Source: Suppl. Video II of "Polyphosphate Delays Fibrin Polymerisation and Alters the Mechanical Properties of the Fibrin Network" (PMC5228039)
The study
The authors clot purified human fibrinogen with thrombin and calcium, with or without polyphosphate (polyP, a phosphate chain released by activated platelets), and test what polyP does to fibrin formation, structure and mechanics. There are no cells.

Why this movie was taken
To watch the early minutes of clotting live by spinning disk confocal microscopy (60x oil objective). Fibrinogen is 1.62 mg/ml, 7 % of it labelled with Alexa Fluor 488 (green), so green shows fibrinogen and fibrin; thrombin is 0.25 U/ml, CaCl2 5 mM, 37 °C. The caption covers clots with and without 328 µM polyP, but the two frames seen show one unlabelled panel, so it is unsure which condition this is, or whether both are shown in turn. Stacks of 30 images were taken every 15 s; the video covers about the first 6 min. The red clock reads 12:01:22 in the first frame and 12:06:07 in the last, probably elapsed time counted from 12:00:00. Scale arrows: 7 µm (X), 13 µm (Y).

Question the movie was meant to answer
How do fibrin structures appear, move and change during early polymerisation, and does polyP make a difference?

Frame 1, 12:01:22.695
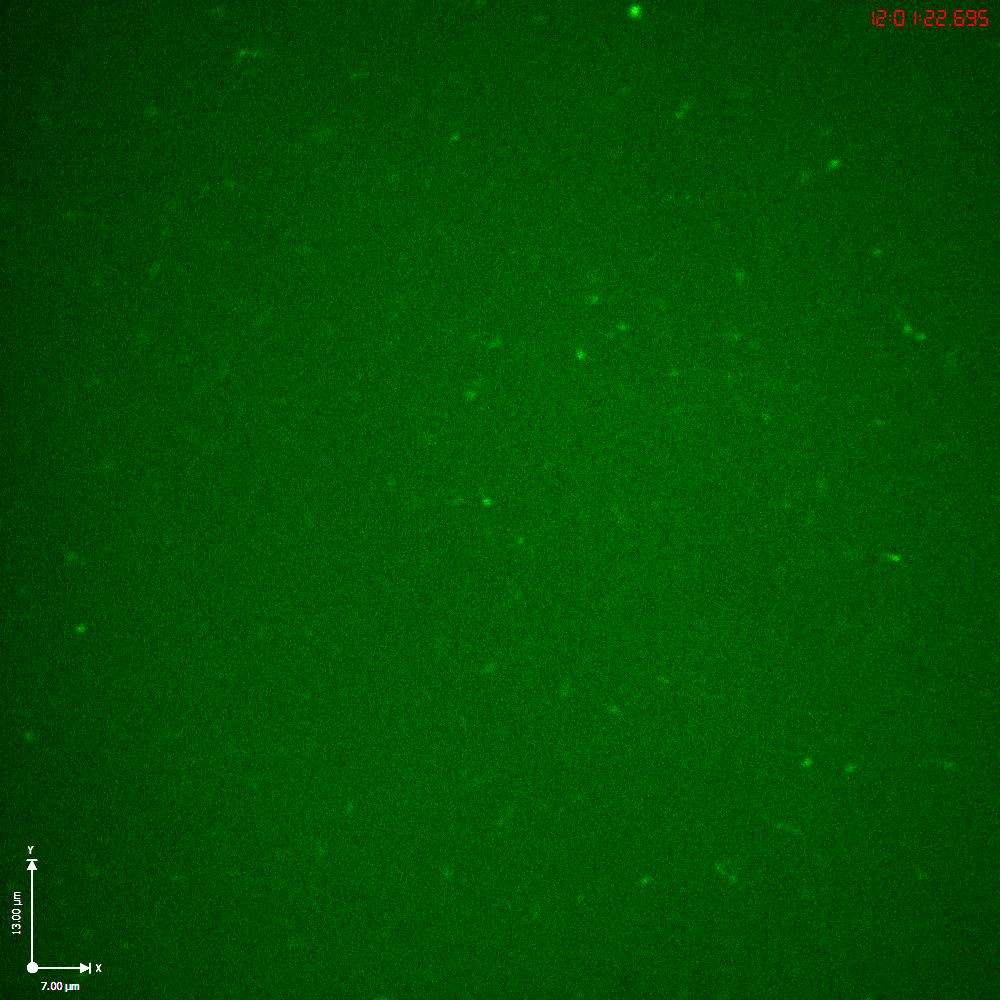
This is a clot reduced to its chemistry: fibrinogen, thrombin and calcium, with no cells. Fibrinogen is a rod about 45 nm long. From other work, thrombin clips fibrinopeptide A from its centre, exposing knobs that fit holes in the ends of neighbouring molecules. The resulting fibrin monomers join half-staggered into two-stranded protofibrils, which lengthen, pack sideways into fibres, and branch until a network spans the sample and it gels. Calcium supports this assembly. PolyP, a polyanion that binds calcium, might alter the balance between lengthening, bundling and branching, and the experiment tests for that; whether polyP is present here is unknown.

At about 1 min 20 s, if the clock runs from mixing, the system is still a liquid before gelation. Most labelled protein remains dispersed, giving an even haze that would include fibrinogen, monomers and protofibrils too small to resolve. Only scattered specks, around a micrometre across, and a few faint rods a few micrometres long stand out, with no connected fibres. These are probably the first fibrin aggregates, although some specks could be fibrinogen clumps present before thrombin acted. Some look smeared or paired, perhaps because they drift freely during imaging; one frame cannot show motion.

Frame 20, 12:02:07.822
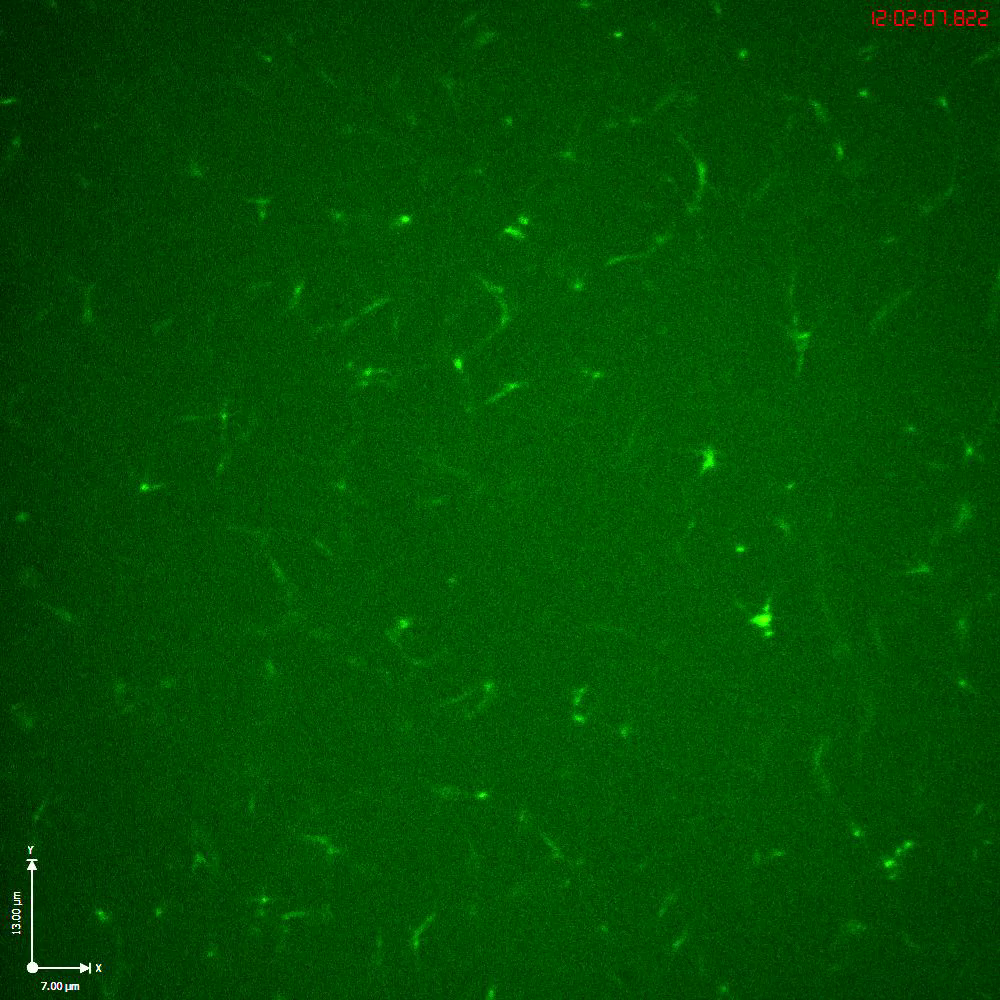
Fibrin assembly has moved from scattered specks to separate growing fibres, and the label gathered in visible aggregates has risen roughly ninefold in 45 s. Specks become more numerous first, then by 12:01:52 short rods and the first compact cluster appear. Only in the last 15 s do fibres of about 10 µm or more become obvious, many of them curved. This rise supports most of the aggregates being made by thrombin. Protofibrils have probably reached the length at which they pack sideways, making fibres thick enough to stand out; in other work this follows a lag in which protofibrils reach about 20-25 monomers (PMC11705221).

A few bright clusters several micrometres wide carry short arms. These may be early branch points, or fibres that collided and stuck; knots like these could bear on polyP, but they cannot reveal the condition.

The sample still behaves as a liquid. Two clusters that appear to be the same ones shift roughly 7–10 µm in the same direction over 15 s, more like flow than diffusion, and most other pieces cannot be recognised from one time point to the next. The persistent haze indicates that much fibrinogen and small fibrin oligomer remains unassembled, and no connected network is visible.

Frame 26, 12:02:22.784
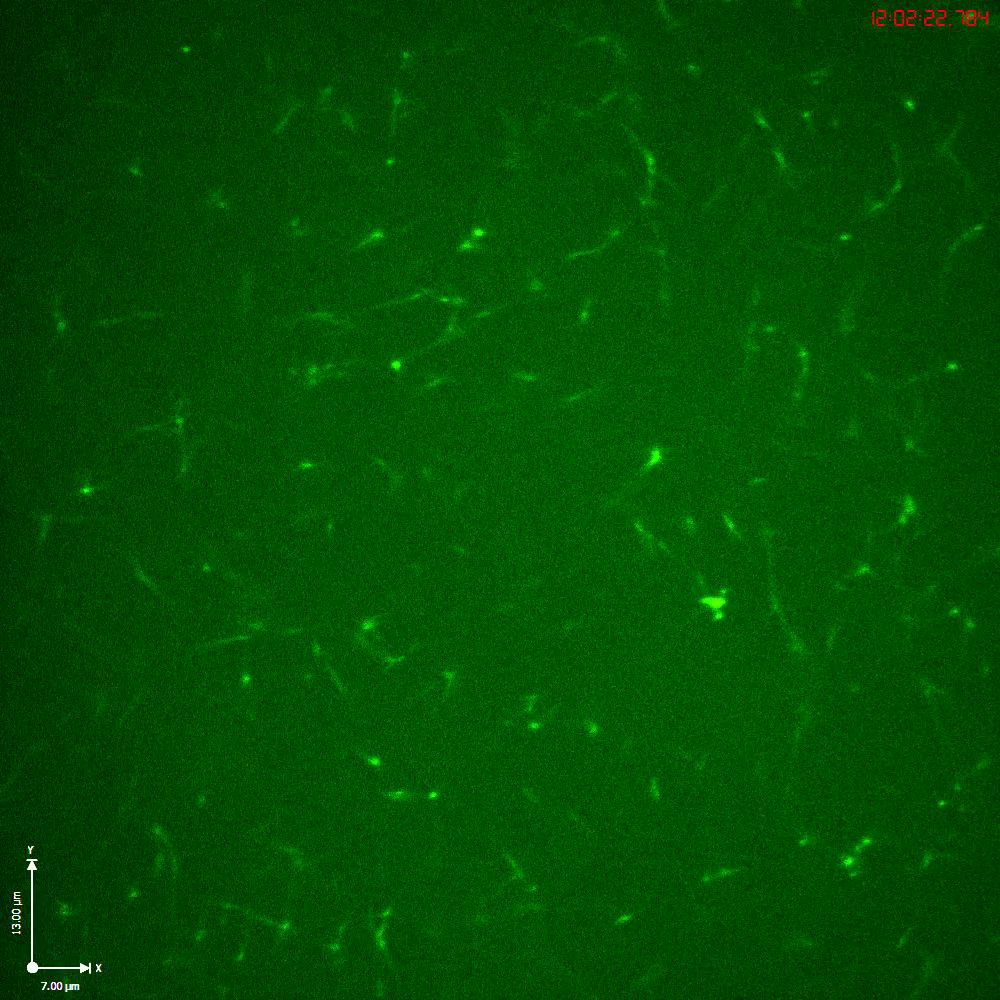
Fibrin is still adding to its early aggregates, and they now seem to be held in some arrangement rather than tumbling freely. Fibres look longer and more often joined: a curved fibre next to a bright speck has become part of a forked structure, and a compact cluster has gained a tail of about 7 µm. Branching, collision and sticking, or an arm tilting into focus could each explain this. The haze persists, so much protein probably remains unassembled or too fine to resolve.

Many recognisable pieces moved the same way by about 4–7 µm, while a curved fibre and an S-shaped one kept their shape and orientation. Free rods of 5–10 µm in a watery liquid should turn noticeably by diffusion in 15 s. Unresolved protofibrils are probably beginning to link into a weak mesh, a change from the liquid seen up to the previous time point, when most pieces could not be recognised again. Flow or stage drift could move that mesh; the shifts differ across the field, which argues against purely rigid stage drift. Nothing here identifies the polyP condition.

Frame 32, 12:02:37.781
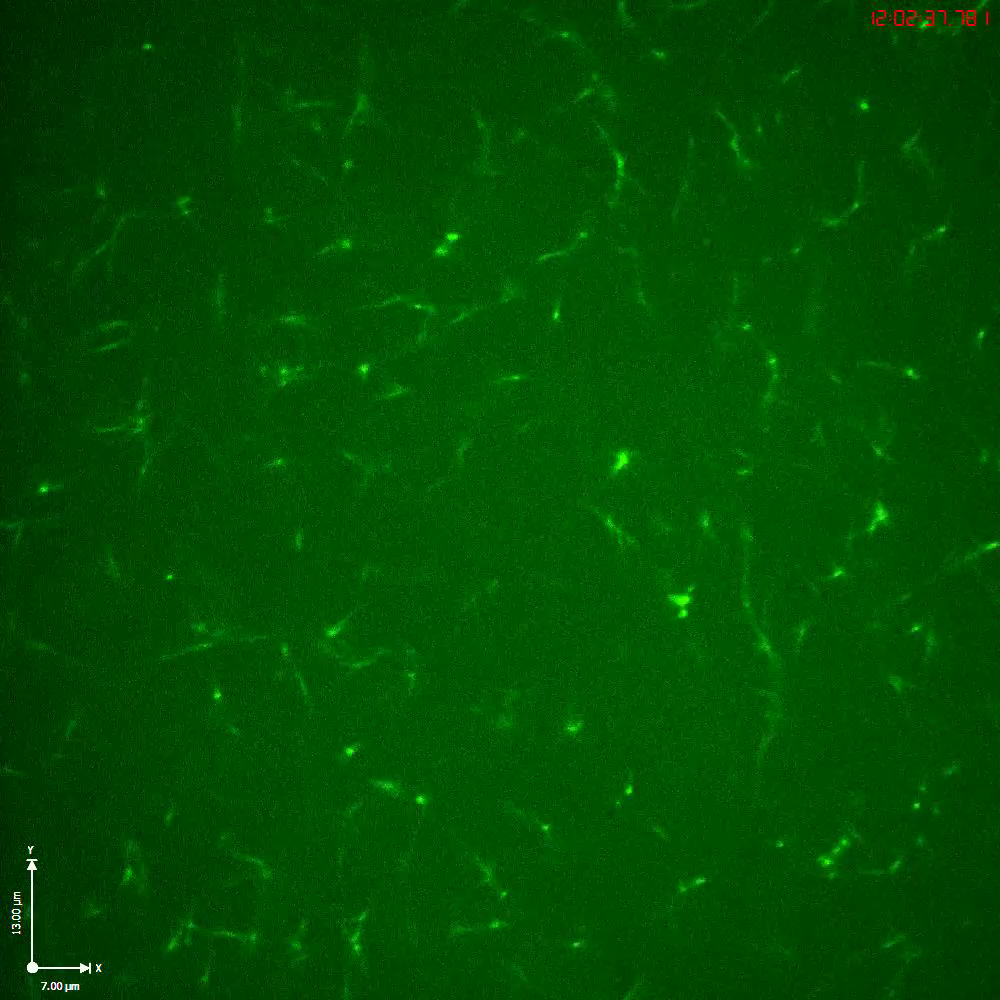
Fibrin is probably thickening along paths already laid down more than starting new fibres, while the loose arrangement from the last interval persists. A long curved fibre and the faint segment beyond it, separated before by a gap of several micrometres, now read as one strand nearly 30 µm long. Protofibrils packing sideways onto a thin link could make it visible, though tilting into focus could do the same. The compact cluster's tail has meanwhile faded, which suits an arm crossing the focal plane better than growth.

Almost all forks, curves and clusters can now be recognised from the last time point, with the same shape and orientation. They moved the same way, mostly about 2.5–5 µm, roughly a third less than before. This fits fine, unresolved strands holding them, but the unequal shifts suggest a soft, deformable mesh or separate pieces in a slow flow. No sample-spanning network is visible, haze persists, and polyP's presence stays undetermined.

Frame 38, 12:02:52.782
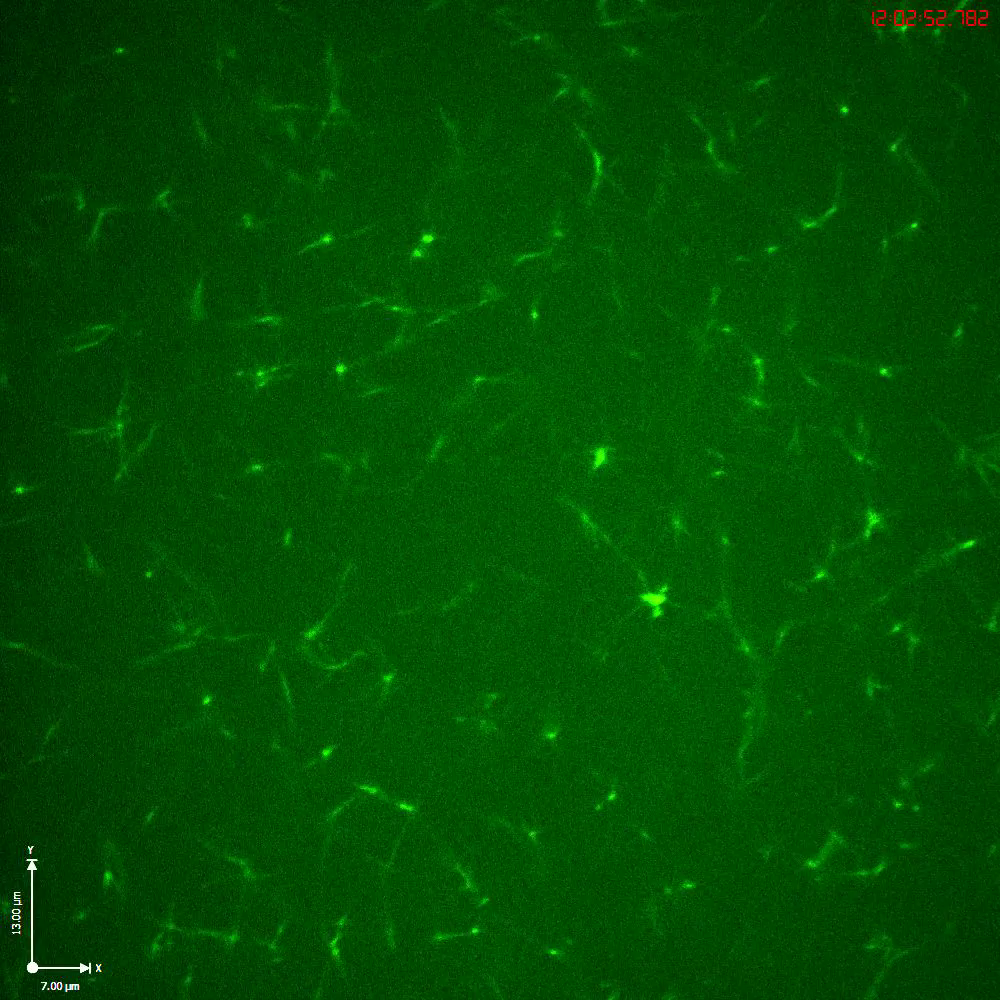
Fibrin strands are becoming visible between pieces that were already there, the strongest sign so far that an unresolved web precedes the fibres we see. A short rod and a bright compact cluster, separated by about 7 µm, are now bridged by a thin, nearly straight strand. Both moved about 3 µm the same way and kept nearly the same separation, so a fine link probably joined them before protofibrils packed onto it. Faint spokes also leave the cluster, suggesting a branching node. Elsewhere, two spots close together now read as one fibre. A tilt into focus remains possible, since other arms, including one on a forked fibre, faded or shortened.

The shared movement has slowed again, to roughly 2–3.5 µm for most pieces and about 1 µm for a few. That fits a stiffening mesh, although dying flow would look the same. Visible fibres still do not span the field, and the haze persists, so assembly is probably far from complete. PolyP's presence remains undetermined.

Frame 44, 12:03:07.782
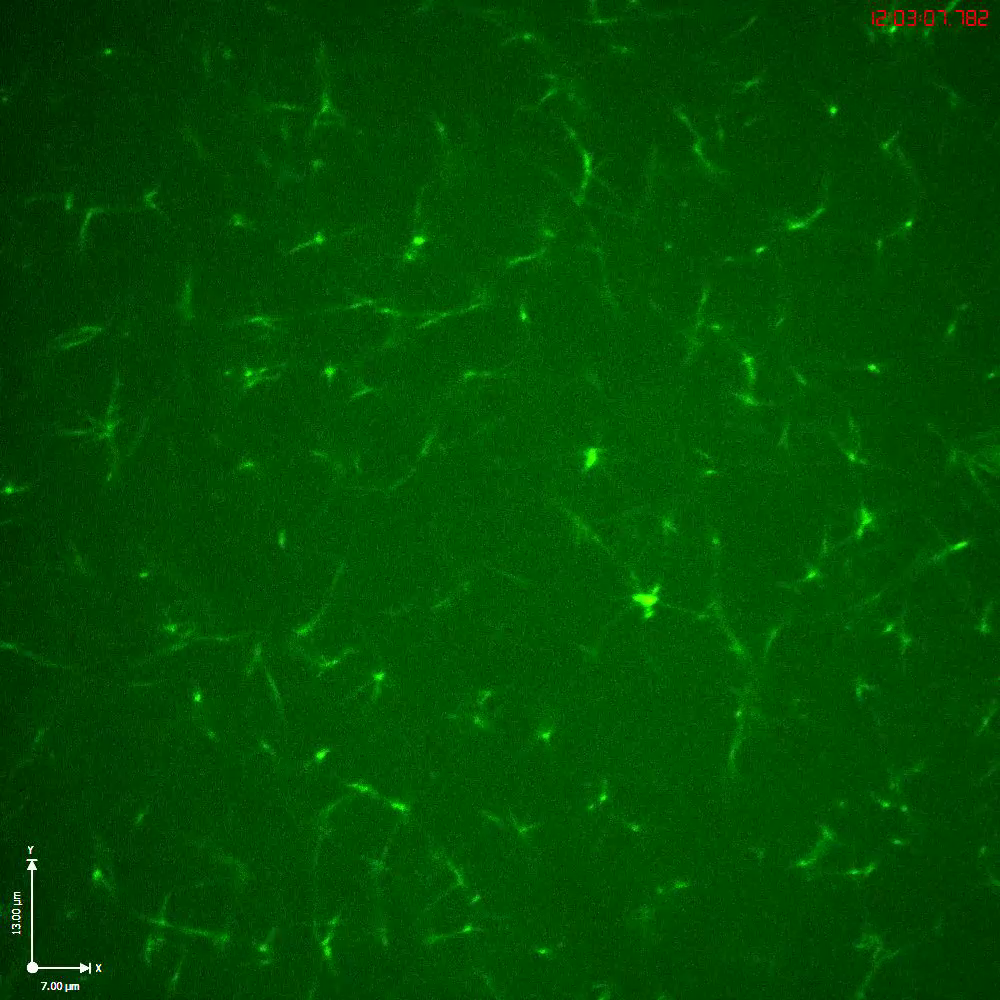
Fibrin now behaves more like one soft, connected gel. Most recognisable pieces moved only about 0.6–1.5 µm the same way, less than half the previous shift, and kept their shape and spacing. This fits linked protofibrils stiffening the mesh, though fading flow or stage drift would look similar.

More links between existing pieces have become visible. The brightest cluster now has a thin strand reaching the long fibre beside it, and an L-shaped fibre is joined to a small fork about 8 µm away. Protofibrils are probably packing sideways onto finer strands already in place, while few clearly new aggregates appear.

The bridge I stressed last time has partly faded in the middle, so it is weaker evidence of steady thickening than I suggested; fibres crossing the focal plane probably explain some of these gains and losses. The persistent haze suggests that much protein is still unresolved, and the polyP condition remains undetermined.

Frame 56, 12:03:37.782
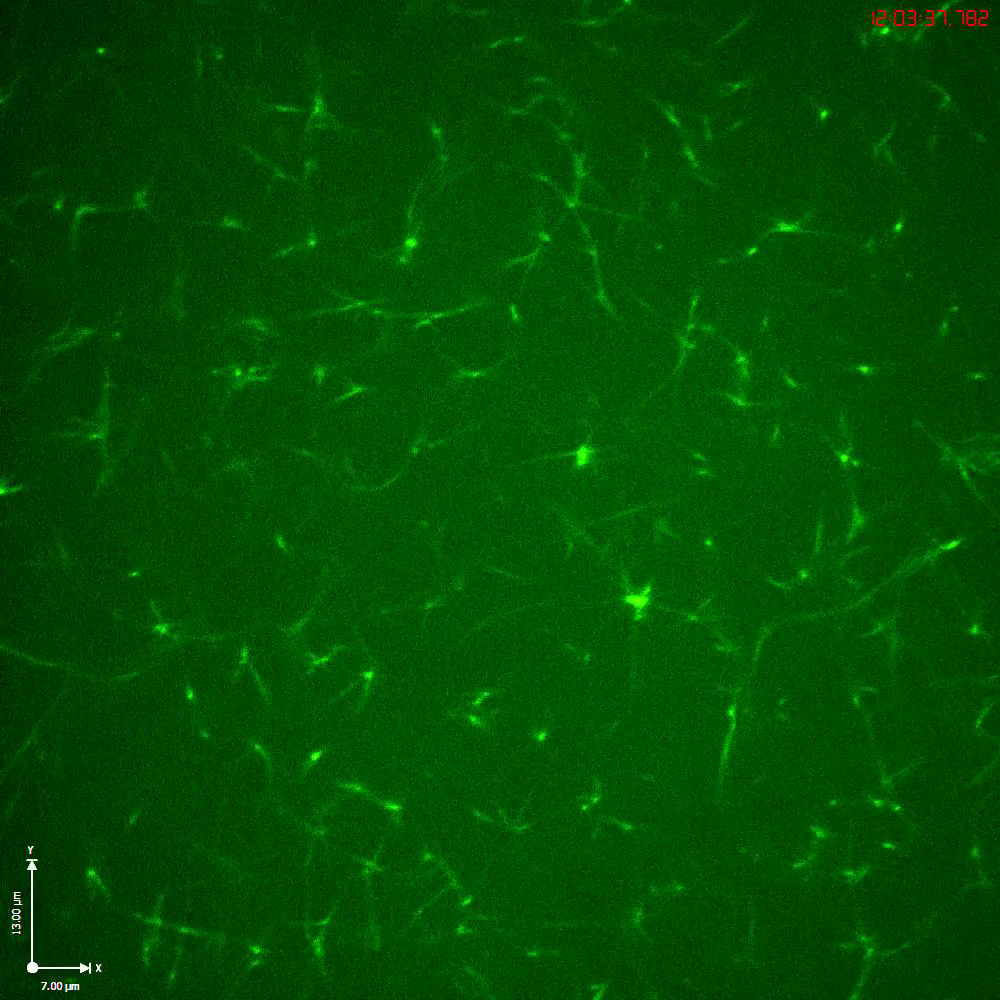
Fibrin is now mainly filling in and reinforcing a soft gel. Recognisable pieces moved only about 0.5-1.3 µm in 30 s, with the brightest cluster moving less in the second half, and neighbours kept their spacing. This fits further crosslinking by branching protofibrils, though fading flow or drift remains possible.

Two formerly separate segments now read as one fibre of about 20 µm, with side arms at a node. To the right of the brightest cluster, a faint fibre became clear within the first 15 s and now runs on for roughly 45 µm. Several clusters gained thin arms. Fibrin probably packed sideways onto strands already in place, since tens of micrometres are unlikely to have grown so quickly from scratch.

The long fibre beside the brightest cluster lost its upper stretch, and its lower part now seems to join the newly clear fibre, so my earlier tracing may have merged strands at different depths. The haze persists; polyP's presence remains undetermined.

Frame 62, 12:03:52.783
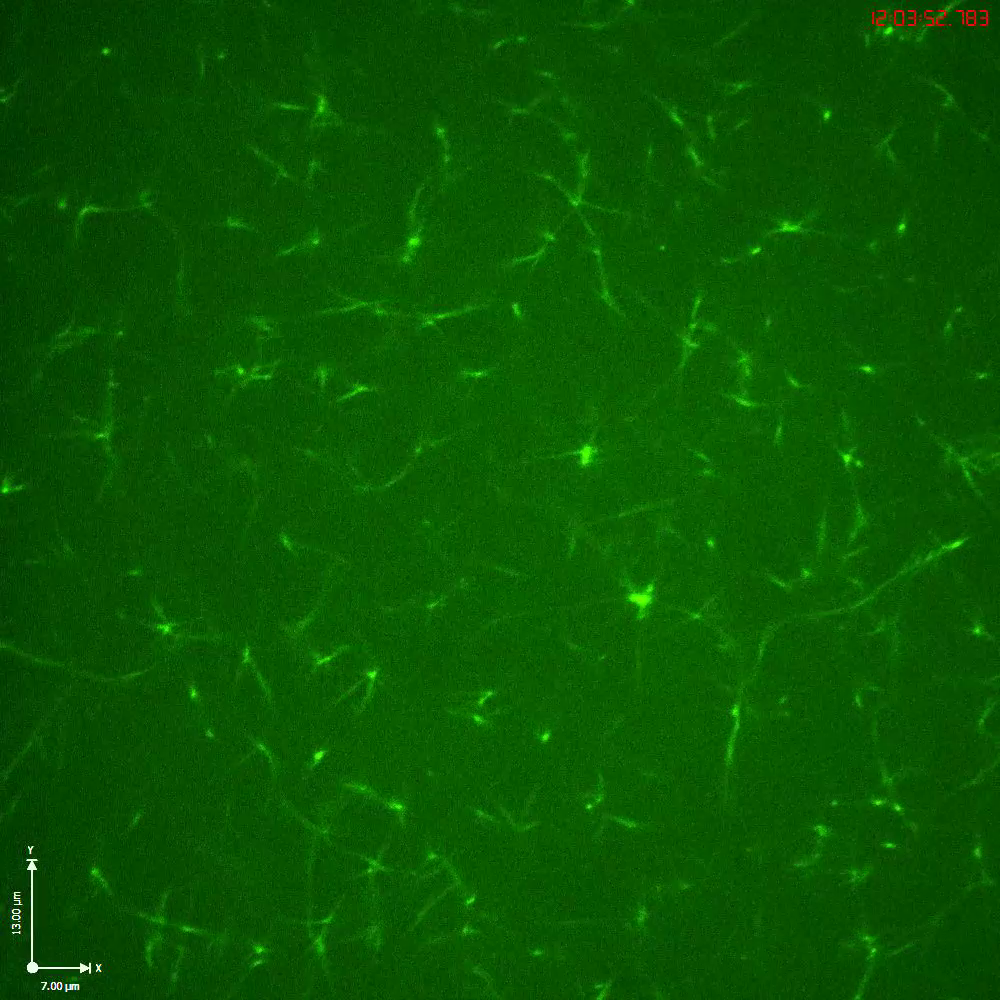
Fibrin changed little in these 15 s, and the gel now seems to hold its architecture, but the motion has reversed. Clusters, forks and curved fibres kept their shape and spacing, and almost all shifted about 0.3–0.6 µm together, opposite to the direction followed until now. Such an even reversal suits a connected gel carried back by its chamber or the stage, or recoiling slightly as one piece; fading flow alone would slow the motion, not turn it round.

Two links became clearer. A faint strand about 14 µm long now curves away from the small fork joined to the L-shaped fibre, and a short fibre in the lower left runs on for roughly 10 µm to a node. Protofibrils probably packed sideways onto existing thin strands.

The haze is about a tenth brighter at once across the whole field. Assembly uses up dispersed protein, so this is almost certainly a change in display. It lowers contrast, so the fading of a diagonal strand beside the brightest cluster, and the paler look of other fibres, cannot be read as loss of fibrin. PolyP's presence stays undetermined.

